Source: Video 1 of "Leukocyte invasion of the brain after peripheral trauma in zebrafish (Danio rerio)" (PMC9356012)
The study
The authors cut the tail tip of zebrafish larvae at 3 days post-fertilization, as a model of peripheral trauma (injury far from the brain), and use live imaging, an il1b mutant line and behavioural tests to study how immune cells and the brain respond.

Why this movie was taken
It is one of a set of time-lapse light-sheet movies comparing leukocyte activity in larvae with and without tail amputation, with normal or mutant il1b. The supplement lists this one as a larva without trauma; the main text cites the same number for a larva with trauma, so the condition is unsure. The larva is anaesthetised, in agarose, at about 4 days post-fertilization, from the double transgenic line kdrl:GFP (blood vessel endothelial cells) and coro1a:DsRed (leukocytes). Vessels appear to be shown in white and leukocytes in magenta; this is inferred from the frames. Single panel showing the head. The red arrow was added by the authors to point to active leukocytes. No clock or scale bar is visible; frame interval not stated.

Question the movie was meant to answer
Where are leukocytes in and around the brain, do they move, and how do any movements relate to the blood vessels?

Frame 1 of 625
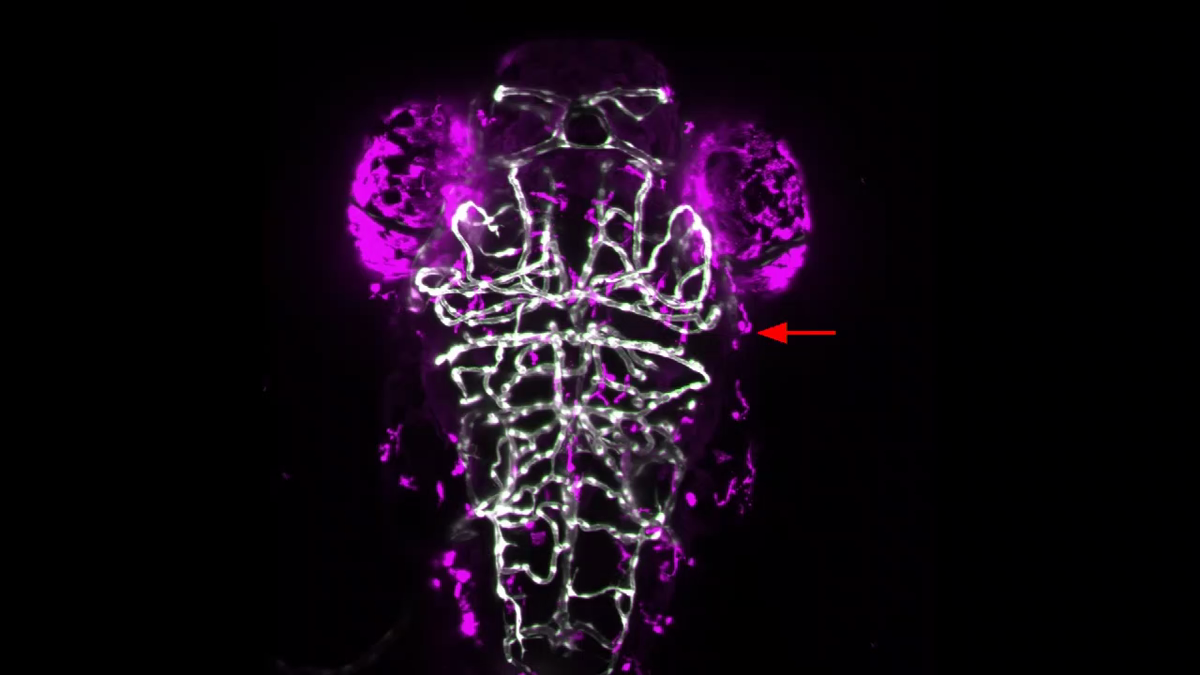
The head of this roughly 4-day-old larva, seen from above, holds two interacting systems: a brain vasculature and a population of leukocytes. Endothelial cells, marked by kdrl:GFP, form the tubes that carry blood through the forebrain, midbrain and hindbrain. The network is already patterned, with long vessels crossing the midbrain and hindbrain and a ladder of finer branches further back.

Coro1a is an actin regulator shared by leukocytes, so its DsRed reporter marks macrophages, neutrophils and microglia without distinguishing them. Branched cells among the midbrain and hindbrain vessels are probably microglia or other macrophages, which sample tissue with their processes. Outside the brain, rounded and elongated cells lie behind the eyes and along both sides of the hindbrain, many of them around the oval, vessel-free areas that are probably the developing ears. The authors' arrow picks out a group just behind one eye. The intense signal over the eyes is probably largely pigment-cell reflection or autofluorescence, so it should not be counted as leukocytes.

The experiment asks whether tail injury, through Il1b, alters leukocyte behaviour this far away; whether this larva was injured is uncertain. Leukocytes are already present inside and around the brain, several overlying vessels, but a projection cannot show whether they touch them, and one frame cannot reveal movement.

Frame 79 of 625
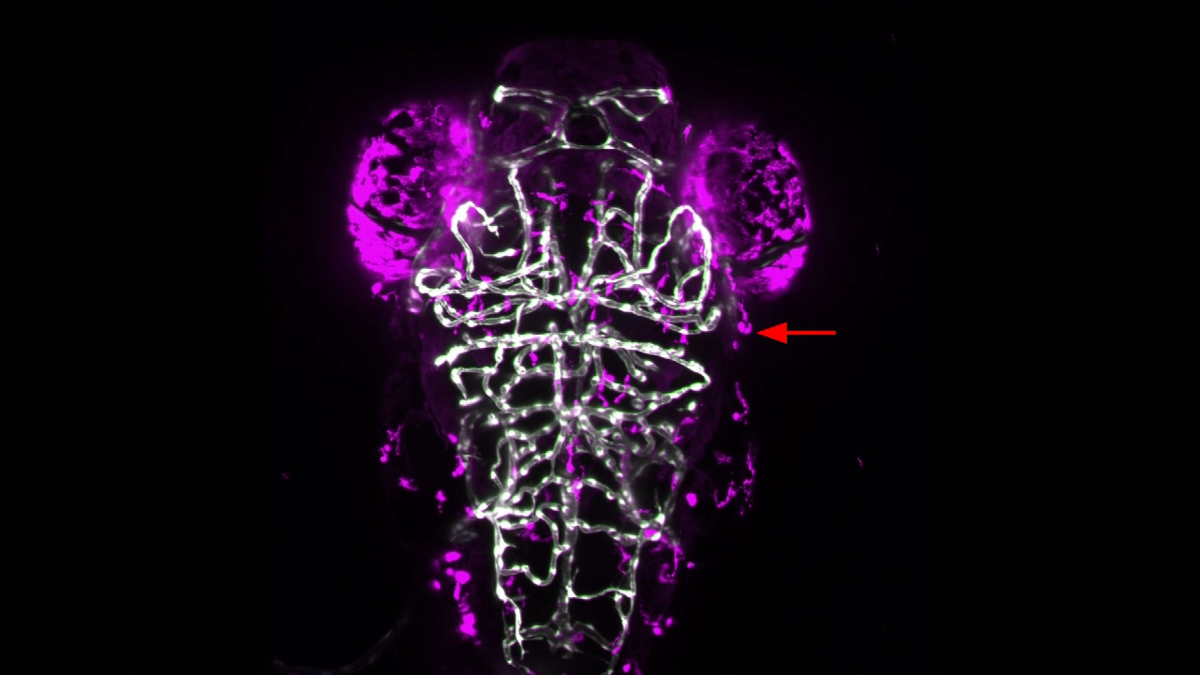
Most leukocytes hold their positions while remodelling their shape, which suggests local surveillance rather than directed migration. The branched cells in the midbrain and anterior hindbrain, probably microglia or macrophages, keep nearly the same sites and change only their processes, as expected if actin is extending and retracting protrusions around an anchored body. The clearest change is in the posterior hindbrain, where a compact leukocyte inside a vessel loop stretches out, and its signal shifts away from the midline and slightly forward, toward a rounded leukocyte signal that sits against the transverse vessel from the start. Another, at the lateral vessel junction on the arrow side, becomes rounder and more prominent over the endothelium. Either could be crawling along the vessel or simply passing above or below it.

The arrowed cells behind the eye change outline slightly but stay put. The endothelial network keeps its layout, so these changes are not drift of the head. Little travel is visible so far, and without a frame interval no speed can be given.

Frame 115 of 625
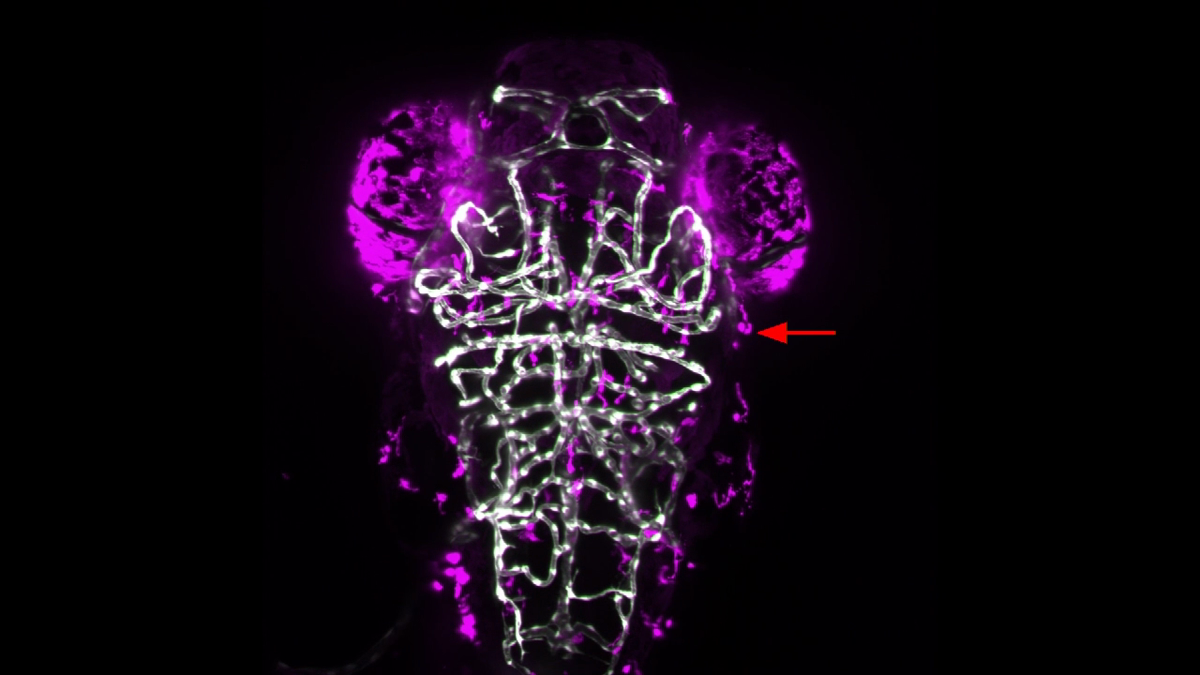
The leukocytes remain in a sessile, probing state: over this interval, none clearly travels from one site to another. The branched cells of the anterior hindbrain, probably microglia or macrophages, keep their bodies in place while their processes shift slightly. In the posterior hindbrain, the leukocyte inside the vessel loop stays just behind the transverse vessel, where it had moved earlier, and spreads into a broader, triangular shape. Outside the brain, two isolated rounded cells, one on each side of the hindbrain, become more angular. Such changes probably reflect local actin-driven protrusion, although slight rotation of a cell could look similar.

The leukocyte at the lateral vessel junction holds its position throughout, which weakens my earlier idea that it was crawling along or passing the endothelium; it may be perivascular, but the overlap does not prove contact. The arrowed cells also stay put, and the vessels keep their layout. So far, nothing indicates recruitment into the brain.

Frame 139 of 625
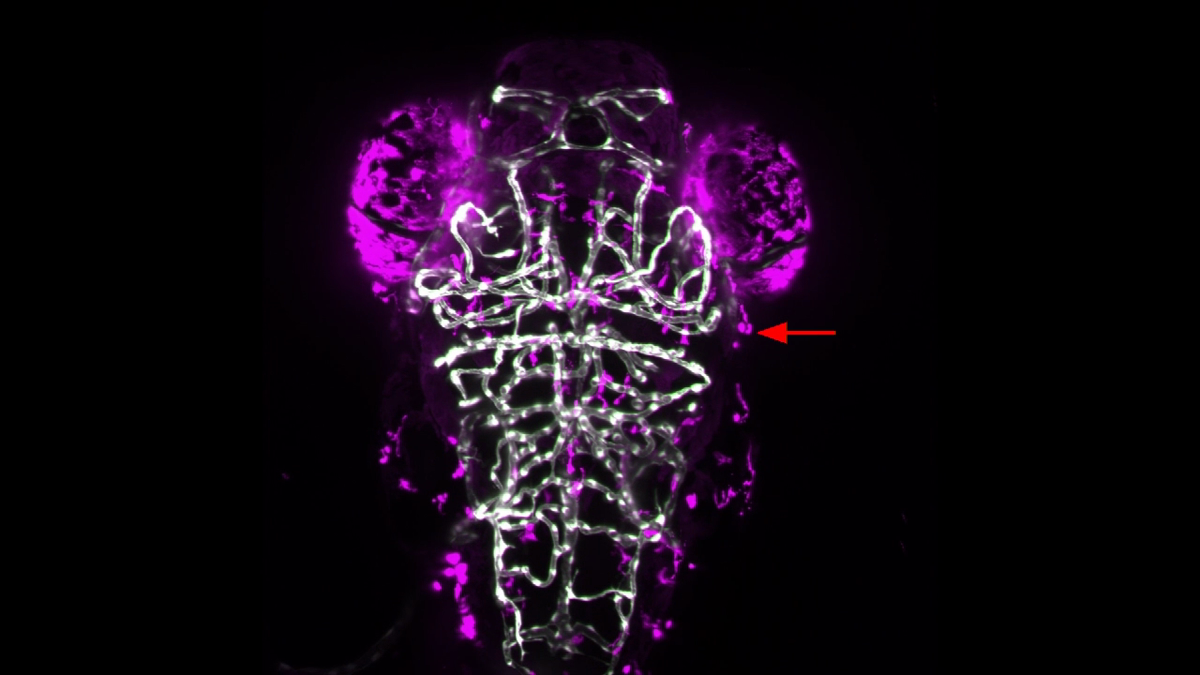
Leukocytes outside the brain start to change more than those inside it. Behind the eye opposite the arrow, a rounded cell that has rested at the eye margin pushes out a blunt lobe toward the midline by the end, pointing at a small branched neighbour. This is probably an actin-driven leading edge, so it could be the start of crawling, although the body has shifted by only a small part of its width. Between the forebrain and the eye on that side, a small leukocyte present since the start pulls in its separate lobes and becomes compact. On the arrow side, the two bodies of the arrowed group look more distinct without travelling.

In the posterior hindbrain, the cell inside the vessel loop keeps its triangular spread and now looks continuous with the rounded signal against the transverse vessel. They may be two cells in contact or one cell whose parts have joined; the projection cannot tell. The branched midbrain and hindbrain cells, probably microglia or macrophages, and the endothelial network keep their layout, with no visible entry into the brain.

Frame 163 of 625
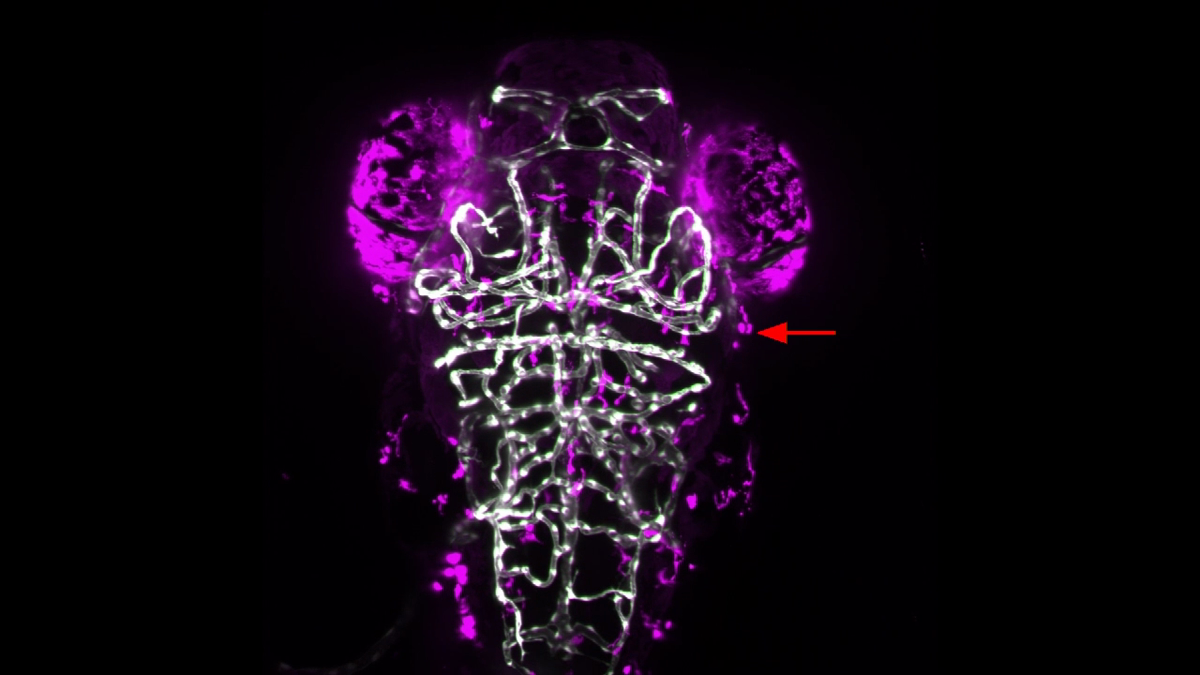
A leukocyte outside the brain lengthens while the rest of the population keeps its sites. Behind the eye opposite the arrow, the cell that had pushed out a lobe stretches into a curved, bean-like shape that almost reaches the small branched cell behind it. Its centre shifts only slightly, so it is extending its front before bringing its body along, as actin-driven crawling cells commonly do; whether the body will follow is not yet clear.

The small leukocyte between the forebrain and the eye on that side stays compact at the site it has held from the start. The branched cells of the midbrain and anterior hindbrain, probably microglia or macrophages, keep both their bodies and their main processes in place, and the cell in the posterior hindbrain vessel loop holds its triangular form behind the transverse vessel. The arrowed group also holds its position. Leukocytes lying over vessels keep the same relation to the stable endothelial network, with no sign of crossing their walls. Little time separates these images, so the quiet elsewhere is weak evidence for anchoring.

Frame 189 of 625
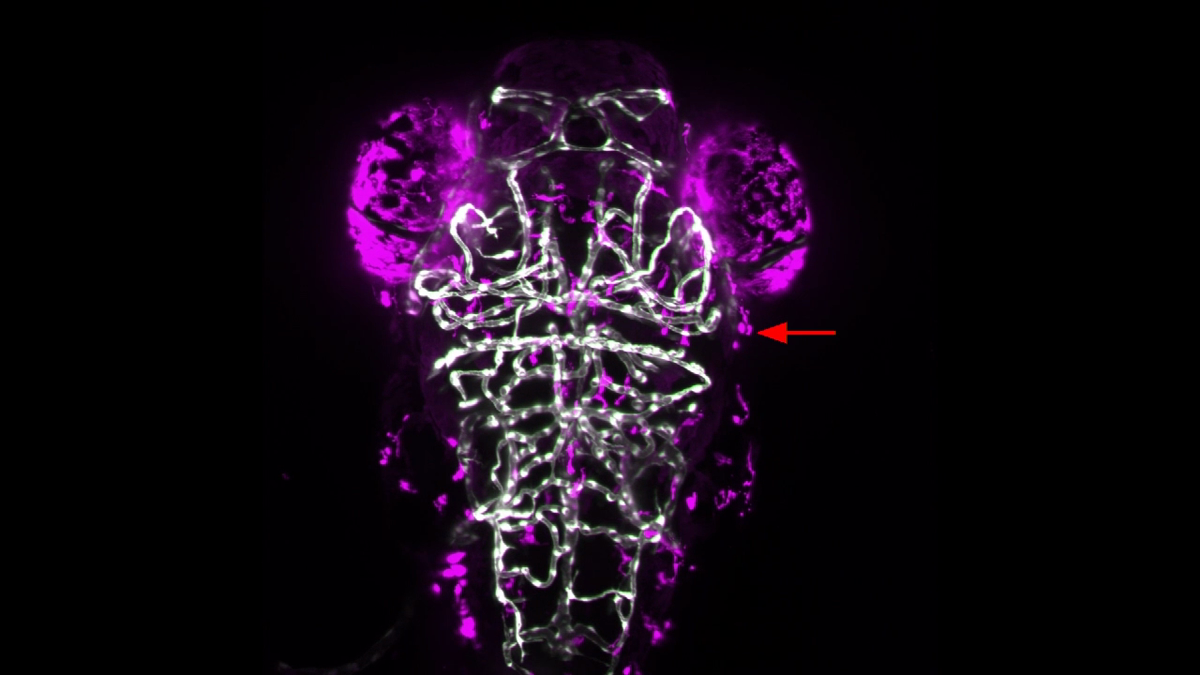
A leukocyte outside the brain crawls about one cell width. Behind the eye opposite the arrow, the stretched cell draws its body after its leading lobe, leaves the eye margin, and becomes compact again further back, where it overlaps the small branched cell it had been reaching toward. Extending the front and then contracting the rear fits actin-driven migration, here directed away from the eye but not into the brain. Beside the posterior hindbrain on the same side, the rounded cells of the cluster flatten and elongate without dispersing, although cells sliding over one another in the projection could look similar.

At the end, coro1a signal fills the fork of the medial midbrain vessel on the arrow side, where there was none before. It takes the shape of the vessel, so it is probably a leukocyte lodged inside the lumen, but one image cannot show how it arrived.

The branched midbrain and hindbrain cells, probably microglia or macrophages, hold their sites, as does the cell in the vessel loop. Faint extensions at the lateral end of the large transverse vessel opposite the arrow appear only in the last frame, so slight tissue movement is as likely as sprouting.

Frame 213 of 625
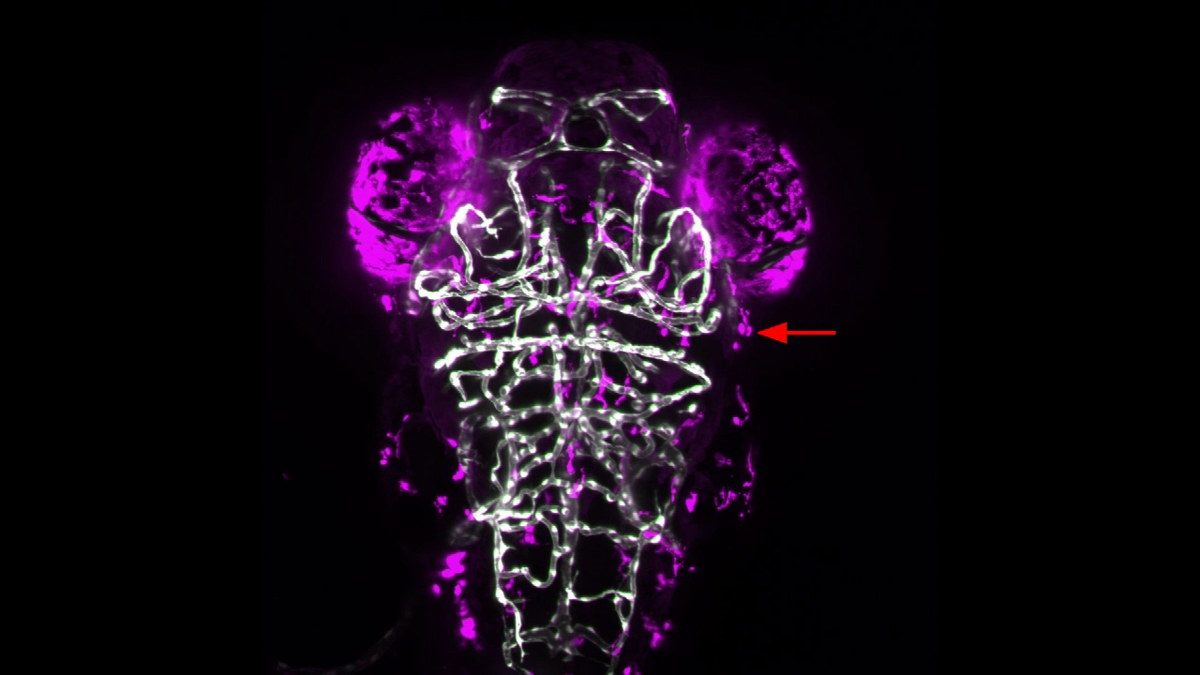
A leukocyte lodged in a brain vessel stays there instead of being swept on by the blood. In the fork of the medial midbrain vessel on the arrow side, the coro1a signal remains and still follows the outline of the lumen. A cell carried freely by flow should have gone by the next image, so this one is probably adhering to the endothelium or wedged at the branch; a cell pressed against the outside of the vessel is less likely but not excluded.

Outside the brain, the crawling cell behind the eye opposite the arrow shifts slightly further back and still overlaps its branched neighbour. Beside the posterior hindbrain on that side, two neighbouring flattened cells lose the gap between them and their signals join. One or both probably spread until they touched; overlap at different depths would look the same, so neither contact nor fusion is shown.

The branched midbrain and hindbrain cells, the cell in the vessel loop and the arrowed group hold their sites. The faint extensions at the lateral end of the large transverse vessel are no longer evident, which argues against a stable sprout.

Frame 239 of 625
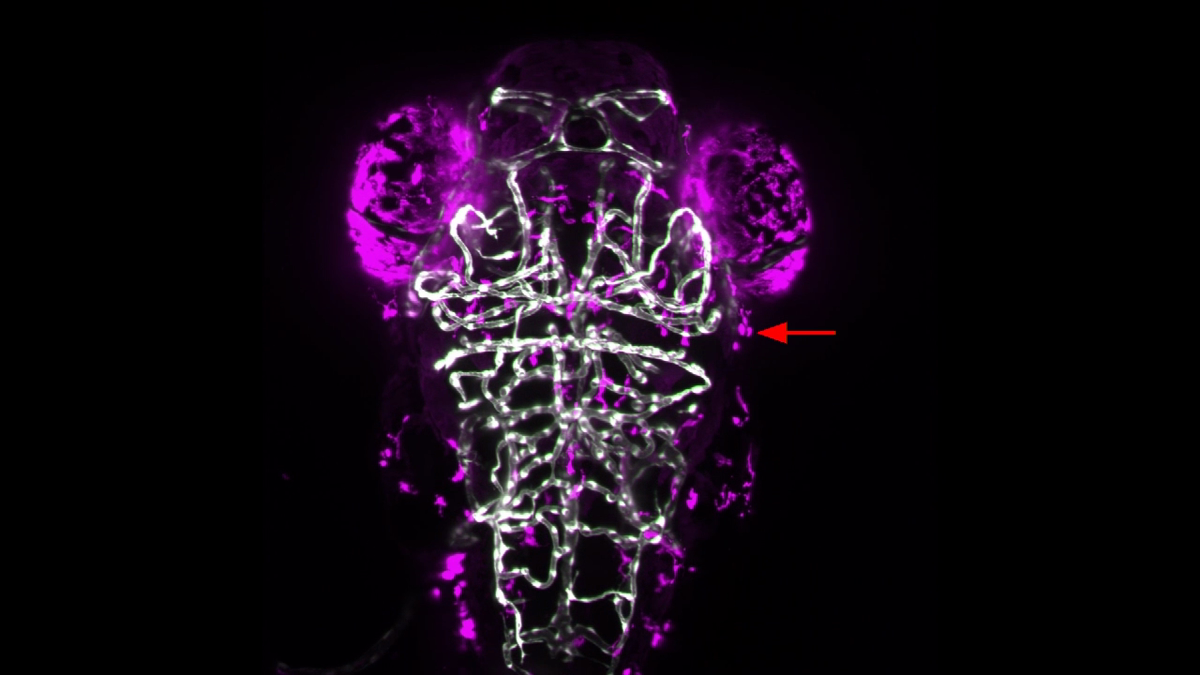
Two leukocytes move, one along a brain vessel and one outside the brain. In the medial midbrain vessel on the arrow side, the coro1a signal that was lodged in the fork narrows, passes through the junction and enters the forward segment, changing shape to match the lumen as it goes. This is probably a leukocyte crawling on the inner wall. In mammals, patrolling monocytes crawl along endothelium in this way (PMC8485030), but the cell type here is unknown. A second, single-image signal appears in the limb behind the fork and is probably a cell passing in the blood.

Behind the eye opposite the arrow, the crawling cell moves back by about another cell width and ends on the small branched cell. The combined outline looks branched, with thin processes toward the eye. At least one of these processes belonged to the branched cell already, so the change is not simply one cell switching to a probing shape.

In the midbrain on the arrow side, the cell medial to the looping vessel keeps its body in place while its forward process lengthens and hooks. The other branched cells, the vessel-loop cell and the arrowed group keep their sites.

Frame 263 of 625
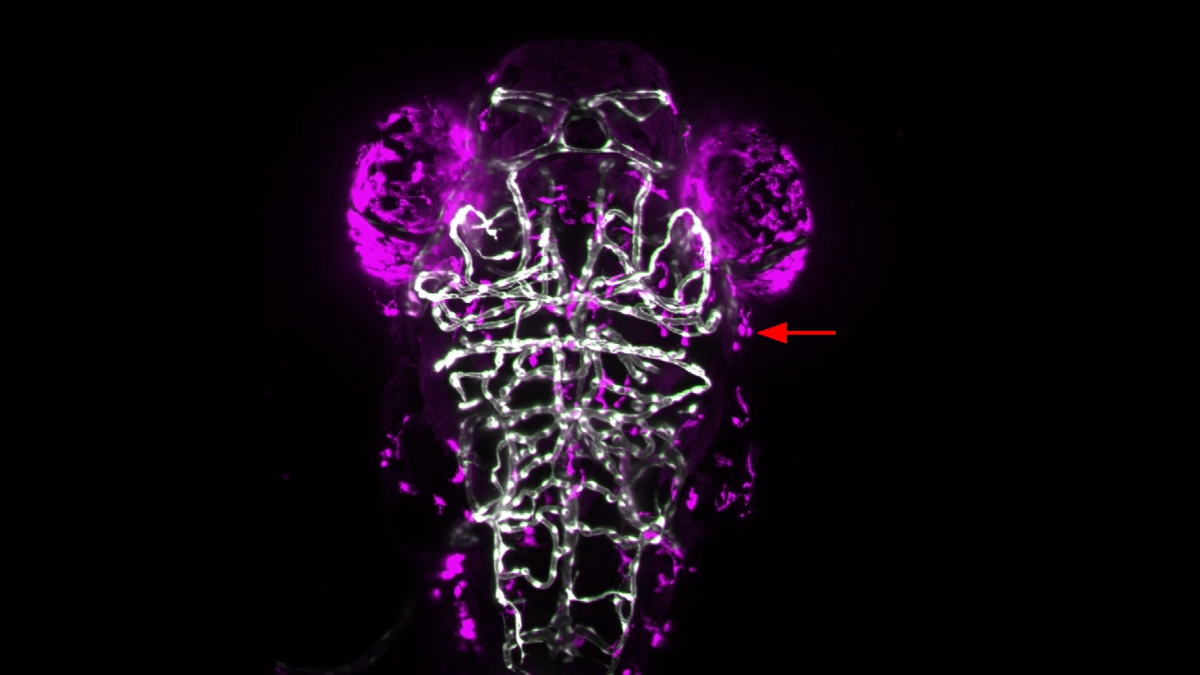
A leukocyte probably moves into view at the front of the head, outside the brain, while those already moving pause. A small coro1a-positive signal appears late in the interval just beyond the lateral end of the anterior forebrain vessel, on the side opposite the arrow, and is still there at the end. It was probably crawling through superficial tissue or up from a deeper level, but no approach path is visible. Its position near the vessel does not show that it came out of the blood.

The leukocyte in the medial midbrain vessel on the arrow side holds the forward segment it had just entered, so its progress is stepwise, with stops, rather than carried by flow. Behind the eye opposite the arrow, the cell that had crawled back stops and becomes flatter, with thin processes still reaching toward the eye. The leukocyte between forebrain and eye has put out a forward process again after its compact phase. The other branched cells in the brain, the vessel-loop cell, the arrowed group and the endothelial network hold their layout, with no visible crossing of a vessel wall into brain tissue.

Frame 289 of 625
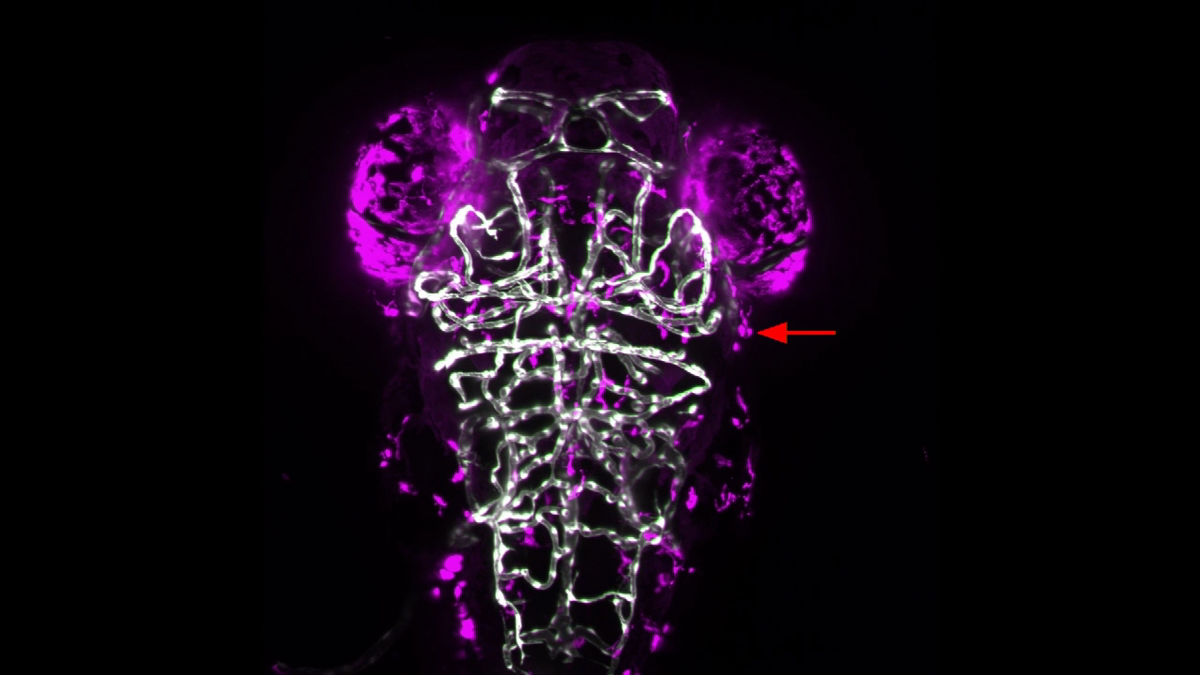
A leukocyte within the midbrain empties its body into the process it had already extended. On the arrow side, in the gap just medial to the large looping vessel, a coro1a-positive cell, probably a microglial cell or macrophage, begins with a club-shaped rear body and a thin forward process already curved into a hook. By mid-interval the rear body has shrunk while the process thickens, so the whole cell becomes a smooth crescent and keeps that form to the end. Actin-driven extension followed by flow of the body into the new arm probably explains this, perhaps as the cell wraps around something unlabelled such as a neighbour or debris; no uptake can be seen. It amounts to a short forward transfer of the cell, within the span of its own process.

The leukocyte in the medial midbrain vessel keeps its place, still filling the segment ahead of the fork. Outside the brain, a thin cell between forebrain and eye on the arrow side extends a side process. The arrowed group, most branched brain cells and the endothelial network hold their layout. The crescent's cell lies beside vessels but does not follow them.

